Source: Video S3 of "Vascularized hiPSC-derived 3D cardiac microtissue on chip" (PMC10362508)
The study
The authors place cardiac microtissues, made from human iPSC-derived cardiomyocytes, endothelial cells and cardiac fibroblasts, in a fibrin hydrogel inside a microfluidic chip together with additional iPSC-derived endothelial cells and human brain vascular pericytes. They study the vessels in and around the microtissues and how endothelial cells and cardiomyocytes influence each other.

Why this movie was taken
It is part of the basic description of the vascularized microtissue on chip. Fluorescent beads (2 µm) were added to the medium at one inlet of the chip. Left panel, labelled "Contraction video": cardiomyocytes (green, ACTN2, a sarcomere protein) and endothelial cells (orange, mCherry). Right panel, labelled "Perfusion video": endothelial cells (orange) and beads (white). The caption calls this a simultaneous two-channel recording; whether the panels are exactly in step in this file is unsure. Spinning disk microscope, 40×. No clock or scale bar is visible, and frame interval is not given; many frames in the file are repeats. Chips were characterized between days 5 and 7 of culture.

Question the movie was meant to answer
Do beads enter the vessels at the microtissue, and if so, where are they and how do they move?

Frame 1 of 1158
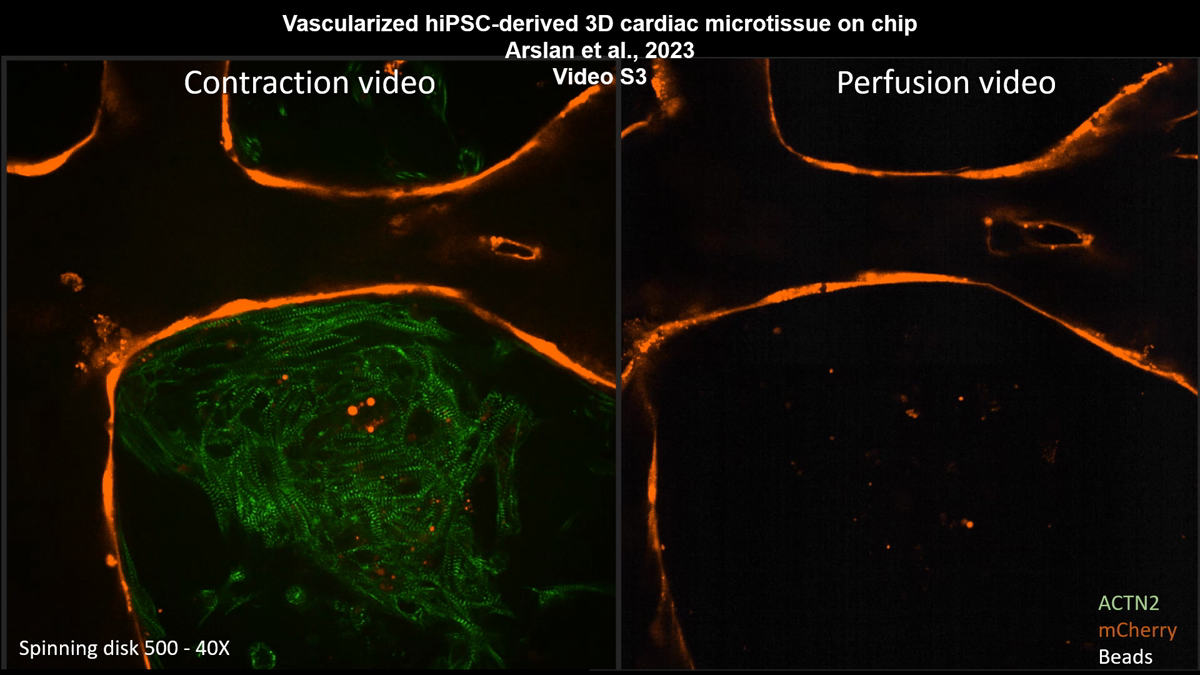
Human cardiomyocytes and a network of endothelial vessels share this fibrin gel, and the experiment asks whether those vessels carry fluid past or into the heart tissue. ACTN2 marks the Z-discs, where actin filaments anchor. In cardiomyocytes generally, each calcium rise lets myosin pull neighbouring Z-discs together, shortening the cell. Here the Z-discs form regular cross-striations along many myofibrils, so the contractile machinery is well organised. Myofibrils run parallel to the vessel wall at the tissue edge but in mixed directions deeper in, so a beat would probably deform the tissue unevenly.

mCherry-positive endothelial cells form thin, continuous walls around wide, branching dark spaces, most likely the lumens. The microtissue lies directly against the outer side of one wall, with more ACTN2-positive cells across the vessel. A small endothelial ring within the vessel may be a cross-sectioned strand or pillar. Inside the microtissue, mCherry appears only as scattered spots, possibly cell fragments, with no clear lumen in this plane. Fibroblasts and pericytes are unlabelled.

No beads are evident in the lumen yet. If they arrive, they will report an open path from the inlet; their motion could reflect inlet pressure, wall movement from beating, or both. A single frame cannot show beating or flow.

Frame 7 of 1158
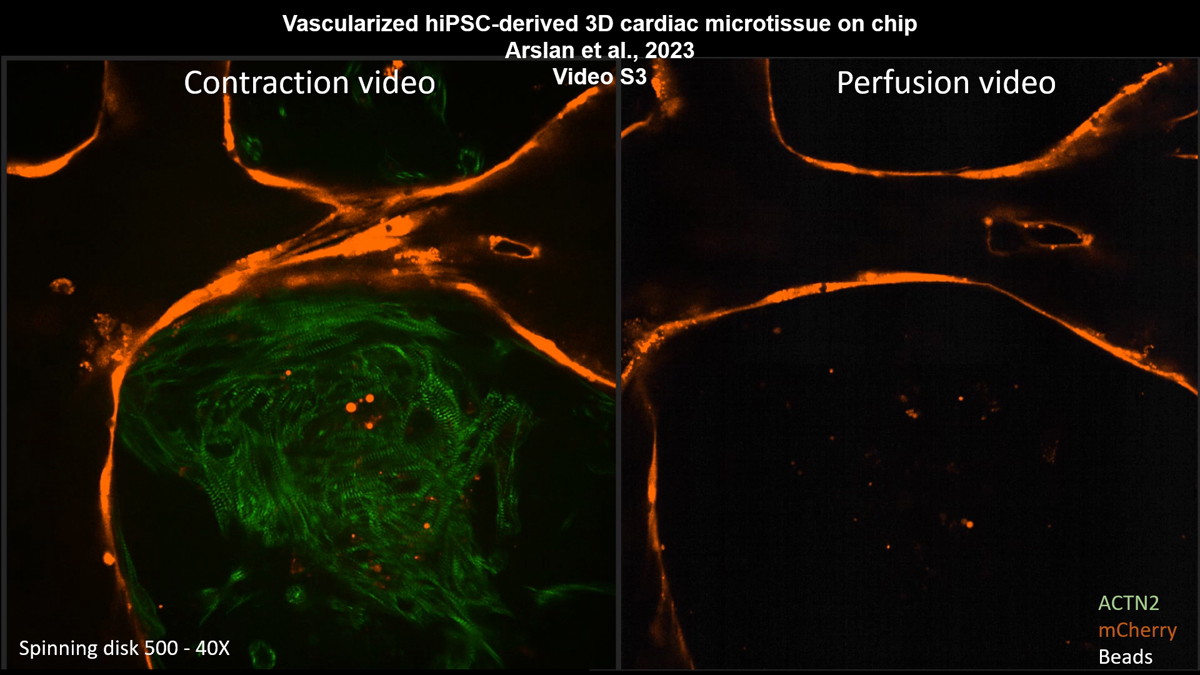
The cardiomyocytes have probably begun a beat, deforming the vessel wall they press against. Between frames 1 and 4, a sheet of elongated, mCherry-positive endothelial cells appears where the lumen was dark, bridging the two walls, and it is still there at frame 7. Cells cannot migrate or grow that fast. More likely, contraction moved the vessel's floor or roof through the thin optical section, so we now see the wall face-on. Real narrowing of the lumen is possible, but one plane cannot show it.

A focus shift alone fits poorly, because the opposite wall and small endothelial ring stay sharp. Meanwhile the ACTN2 striations blur, most clearly near the vessel, and spots within the tissue shift only slightly, suggesting much of the motion is in depth. A return to the earlier shape would support a beat.

In the perfusion panel the walls do not move and no beads appear, so the panels do not look in step here, and flow remains untested.

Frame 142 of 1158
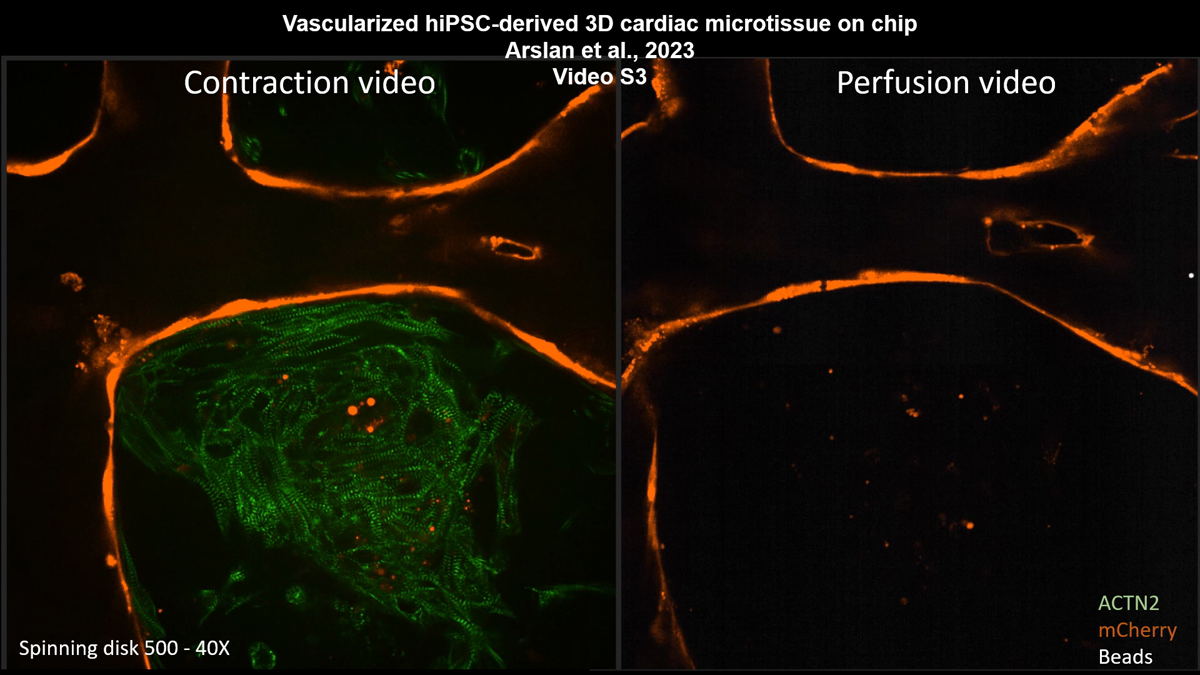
The cardiomyocytes relax, and the vessel wall springs back with them. The face-on endothelial sheet has shrunk by frame 29 and is gone by frame 52, leaving a single thin wall and a clear lumen, while the ACTN2 striations sharpen again. This return strongly supports a beat. The sheet appeared within three frames but took longer to leave, consistent with slower relaxation, when calcium is generally pumped back into stores and crossbridges detach. The tissue then stays at rest.

In the perfusion panel, the wall beside the microtissue broadens around frames 97 to 119 and recovers by 142, probably another beat. The contraction panel is quiet then, so the two are indeed out of step.

A bead now sits in the lumen beyond the endothelial ring, at the edge of view. One was there at frame 75 and missing during the wall movement. It may be one bead displaced by the beat and returning, or two different beads. Either way, beads reach this lumen, but steady flow is not yet shown.

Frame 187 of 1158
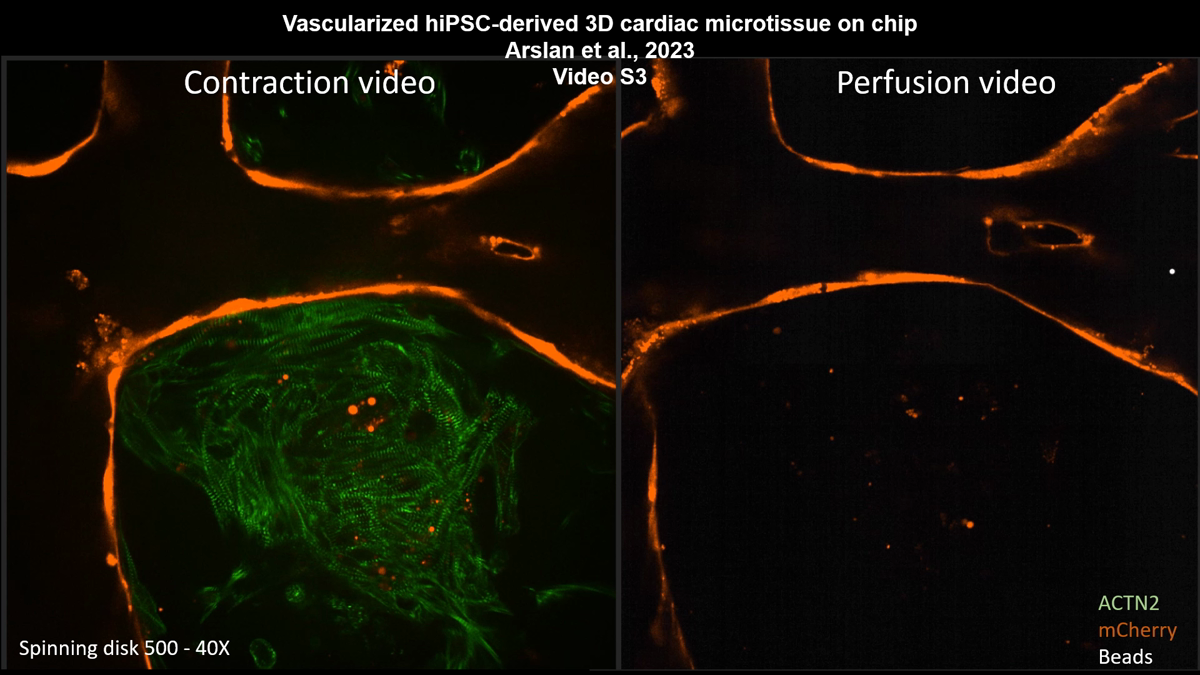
The cardiomyocytes beat again, and the same endothelial sheet reappears in almost the same shape, as expected if an elastic tissue repeats one movement. The sheet is there by frame 149, stays through 172, shrinks at 179 and is gone by 187, again rising faster than it leaves. At 187 the myofibrils beside the vessel are still blurred, so the tissue is probably still settling. The two onsets lie about 145 frames apart; a third would be needed to judge rhythm.

From frame 157, striated ACTN2 myofibrils show among and beneath the sheet, so cardiomyocytes lie close under this wall and probably push or drag it through the optical section.

In the perfusion panel, the bead moves three to four bead-widths inward, toward the endothelial ring. More than half of this comes in one step by frame 157, as the wall finishes the last of its recoil, so refilling of the lumen probably helped. The wall then rests, yet the bead keeps advancing in smaller, equal steps. Slow flow from the inlet is likely, though the fluid could still be settling after the wall movement.

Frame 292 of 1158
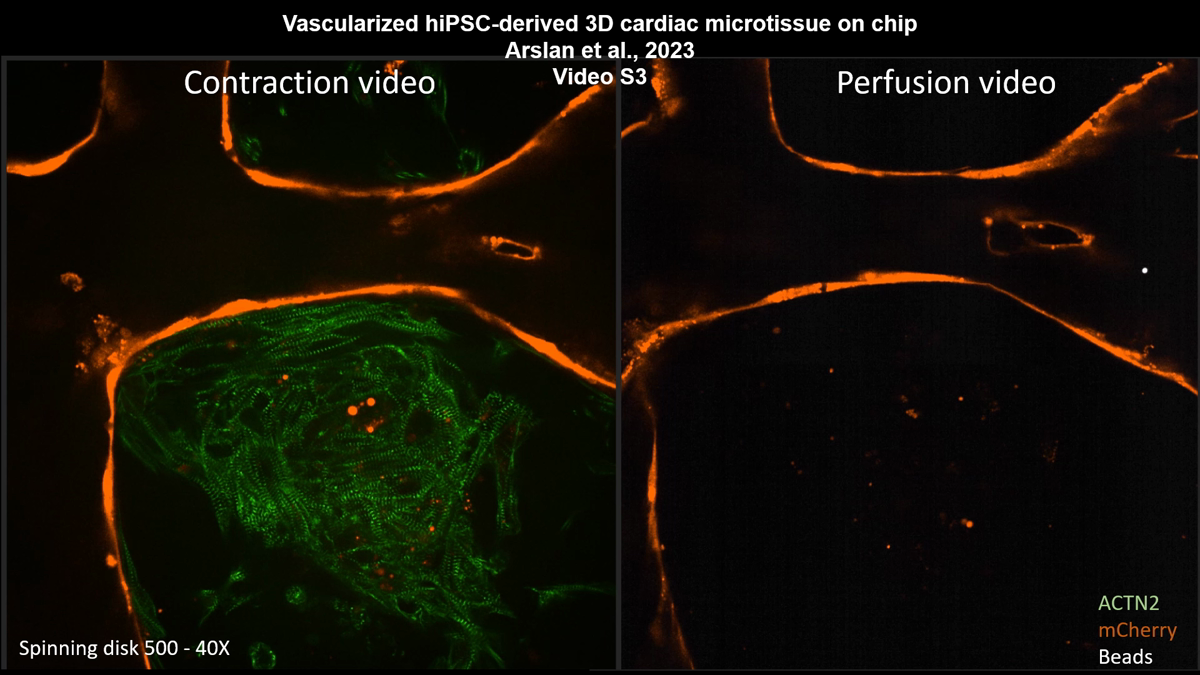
The cardiomyocytes finish relaxing and then rest, while fluid probably keeps moving slowly through the vessel. The ACTN2 striations beside the wall, still blurred at frame 187, are sharp by 205 and hold their place through 292. The myofibrils have thus returned to their resting position, and no third beat has begun.

In the perfusion panel, the bead advances about five bead-widths along the lumen toward the endothelial ring, in small, fairly even steps and always in the same direction. Diffusion would wander, and fluid settling after the earlier wall movement should fade, so that explanation from my last note is now weaker. A small pressure difference from the inlet fits best, though one bead cannot give the vessel's overall flow.

The walls there stay still, even around frame 242, when a 145-frame rhythm would predict another beat. The panels most likely play at different speeds: the contraction panel shows a new image about every 10 frames and this one only about every 15, so its next beat would come later. No bead has entered the microtissue.

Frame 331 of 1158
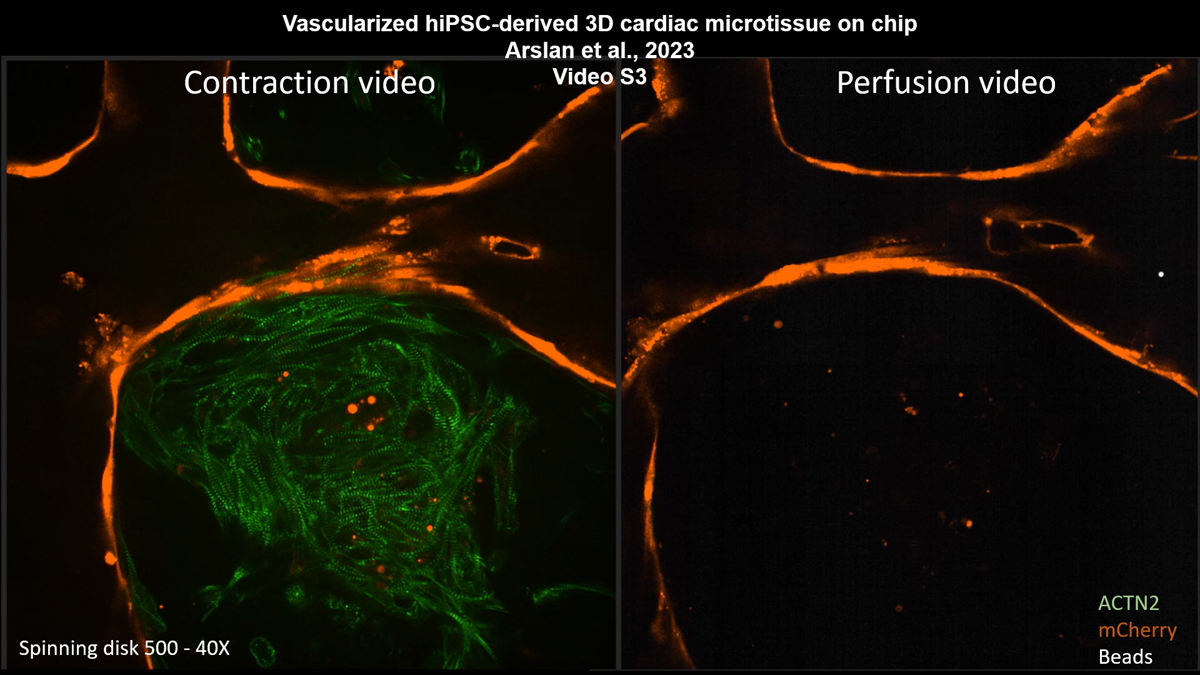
The cardiomyocytes beat a third time: the endothelial sheet returns by frame 299 and is shrinking by 331. This onset again comes about 145 to 150 frames after the last, so beating in the contraction panel looks regular. The wall moves before the ACTN2 pattern, which holds its resting position through 305 and shifts by 311. Since muscle should drive the wall, the delay is probably sequential channel recording, which may also explain the lagging blur I called settling at 187.

In the perfusion panel, another beat broadens the wall and shifts it into the lumen from about 307, some 215 frames after the previous one. Counted in recorded images, both panels beat about once every 14 to 15, so they differ in playback speed rather than rhythm. The bead is still slightly inward at 311, then by 325 is about four bead-widths outward, away from the endothelial ring. The beat probably displaces lumen fluid, so the bead missing during the earlier wall movement may have been pushed out of view. This weakens my inlet-pressure reading: some of the inward drift may be recovery between beats.

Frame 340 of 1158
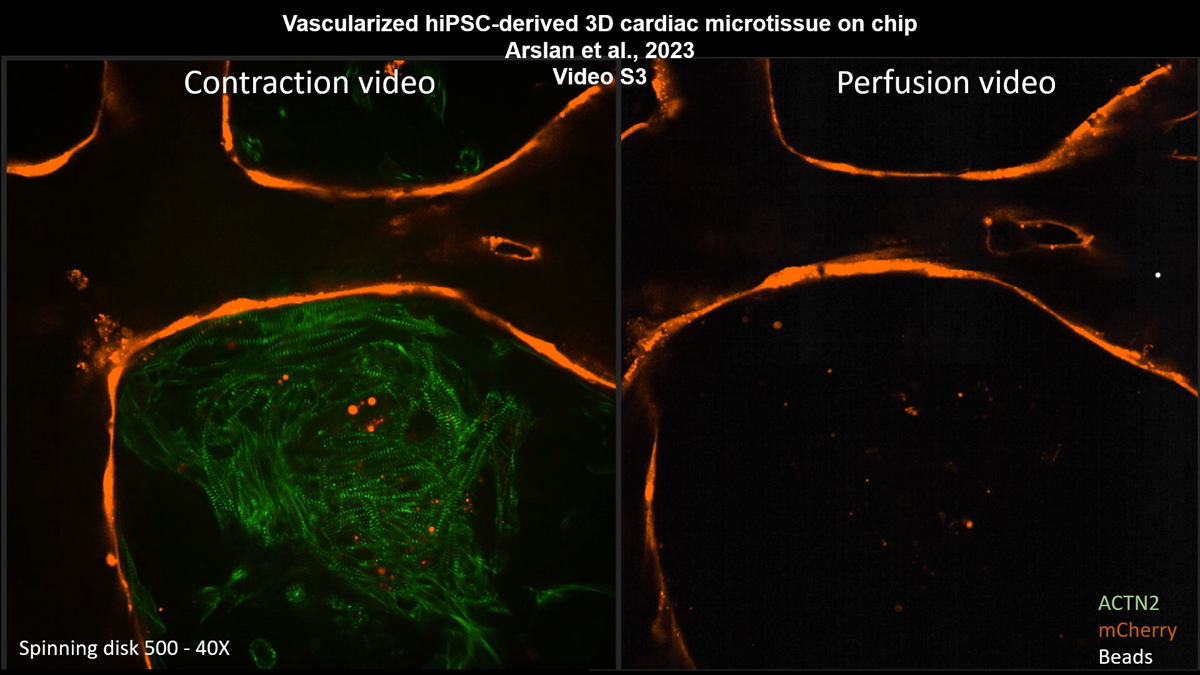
The cardiomyocytes relax from the third beat, and the wall they pushed or dragged springs back. Between frames 333 and 339 the face-on endothelial sheet disappears, leaving one thin wall slightly farther from the lumen's middle, with only a faint haze beyond it. The mCherry spots inside the tissue barely shift, so the beat moves the tissue mainly near the vessel, in depth, or both.

The myofibrils drop out from among the sheet, but those just under the wall are still smeared at 340. ACTN2 thus trails the wall at the end of the beat as it did at the start. A lag at both ends fits sequential channel recording, though slow settling of the tissue is not excluded.

In the perfusion panel the wall is still displaced into the lumen and has only begun to recoil, and the bead, pushed outward earlier, moves about half a bead-width back inward. This is compatible with either slow inlet flow or recovery after that beat; the step is too small to choose.

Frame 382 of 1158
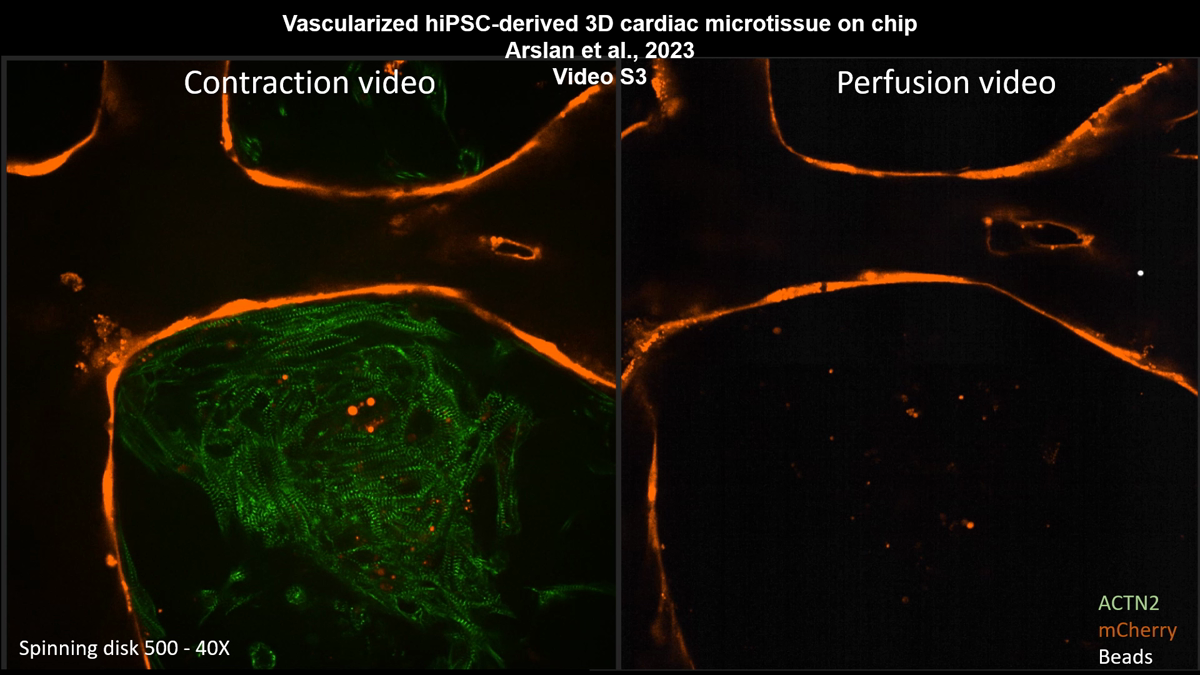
In the perfusion panel, the cardiomyocytes relax and the vessel wall recoils away from the lumen. At frame 340 the endothelial wall is still broad and fringed on its lumen side; the fringe is gone by 354 and the wall thinner and flatter by 368, then unchanged to 382. mCherry spots just beneath it move the same way but less, and deeper ones less still, so this movement is strongest at the vessel edge.

The bead advances about three bead-widths toward the endothelial ring as the wall recoils, at about twice its pace when the wall was at rest. Elastic refilling of the lumen probably contributes, on top of any slow inlet flow. Whether it keeps moving now the wall has settled should help separate the two.

In the contraction panel, the myofibrils under the wall regain sharp striations and the tissue rests.

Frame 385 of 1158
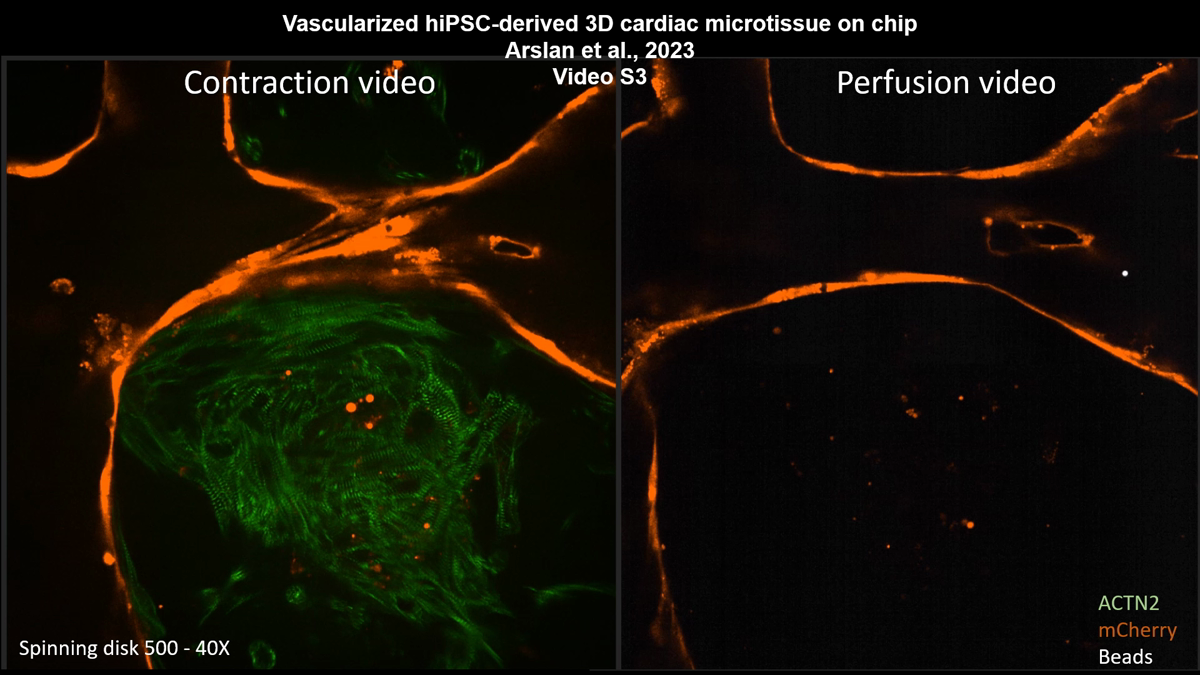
The contraction panel again shows the cardiomyocytes carrying the vessel wall through the optical section. The tissue is still at rest at frame 383, but by 384 the face-on endothelial sheet bridges the lumen as before, and mCherry spots in the tissue shift slightly toward the vessel. The onset comes about 85 frames after the third, not 145 to 150. An early beat is possible, but a restart of the clip is likelier: the image at 381 to 383 repeats frame 1, which also led straight into this movement.

ACTN2 striations smear as the sheet appears, yet largely keep their resting pattern, so ACTN2 still trails mCherry. If ACTN2 is recorded first in each cycle, this beat probably began during its exposure, so sequential recording still fits.

In the perfusion panel, the wall has settled, yet the bead jumps about two to three bead-widths toward the endothelial ring by 383. The jump comes one recorded image after the wall's main recoil, and the bead trailed the wall at the last beat, so refilling of the lumen probably contributes. Its pace once the wall has rested longer should tell this from inlet flow.

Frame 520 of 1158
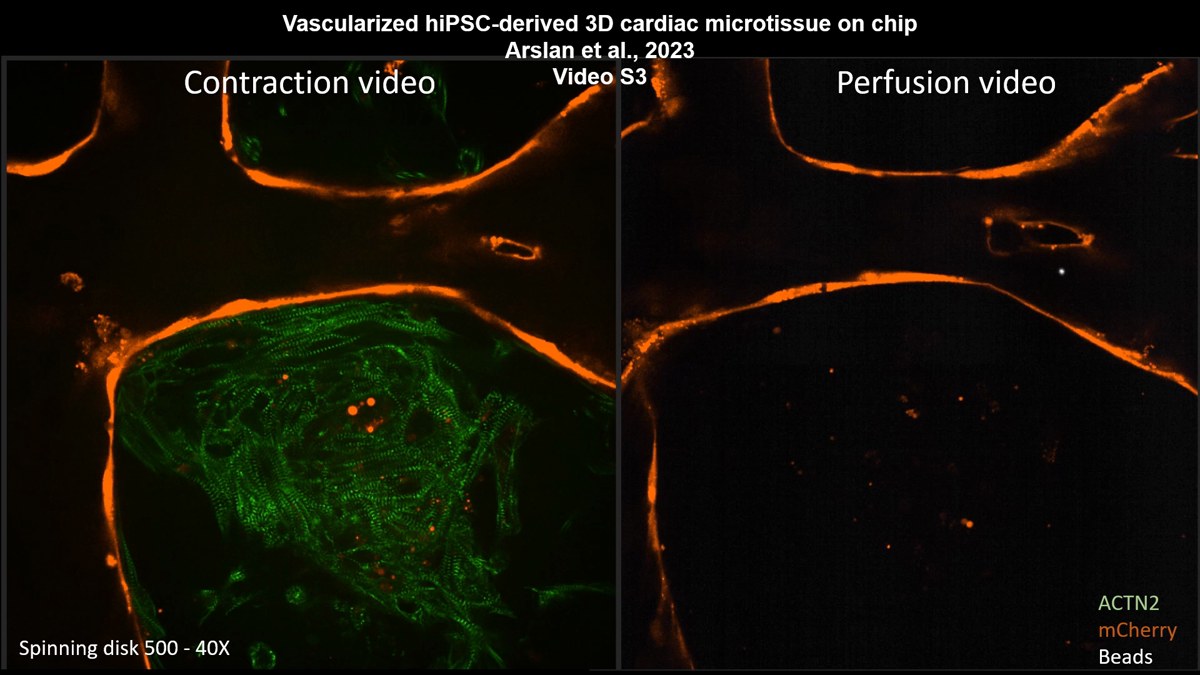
Fluid moves through the vessel on its own: in the perfusion panel the bead travels about ten bead-widths toward the microtissue side of the endothelial ring and now lies between the ring and the vessel wall, while the walls stay still throughout. It advances a little over one bead-width with each recorded image, in nearly equal steps and always inward, faster than its resting pace farther out, perhaps because the lumen narrows beside the ring. Elastic refilling should fade, so this strengthens the case for a slow, pressure-driven flow from the inlet, which the last beat set back only briefly. The bead passes beside the microtissue, within the lumen, not into it.

In the contraction panel, the cardiomyocytes relax from the fourth beat. At 407 the endothelial sheet is receding and striated myofibrils show among it; by 430 the wall is single again and the ACTN2 striations are mostly back in their resting places. The tissue then rests through 520. This sequence repeats the one after frame 1 image by image, so a restarted clip is likelier than an early beat.

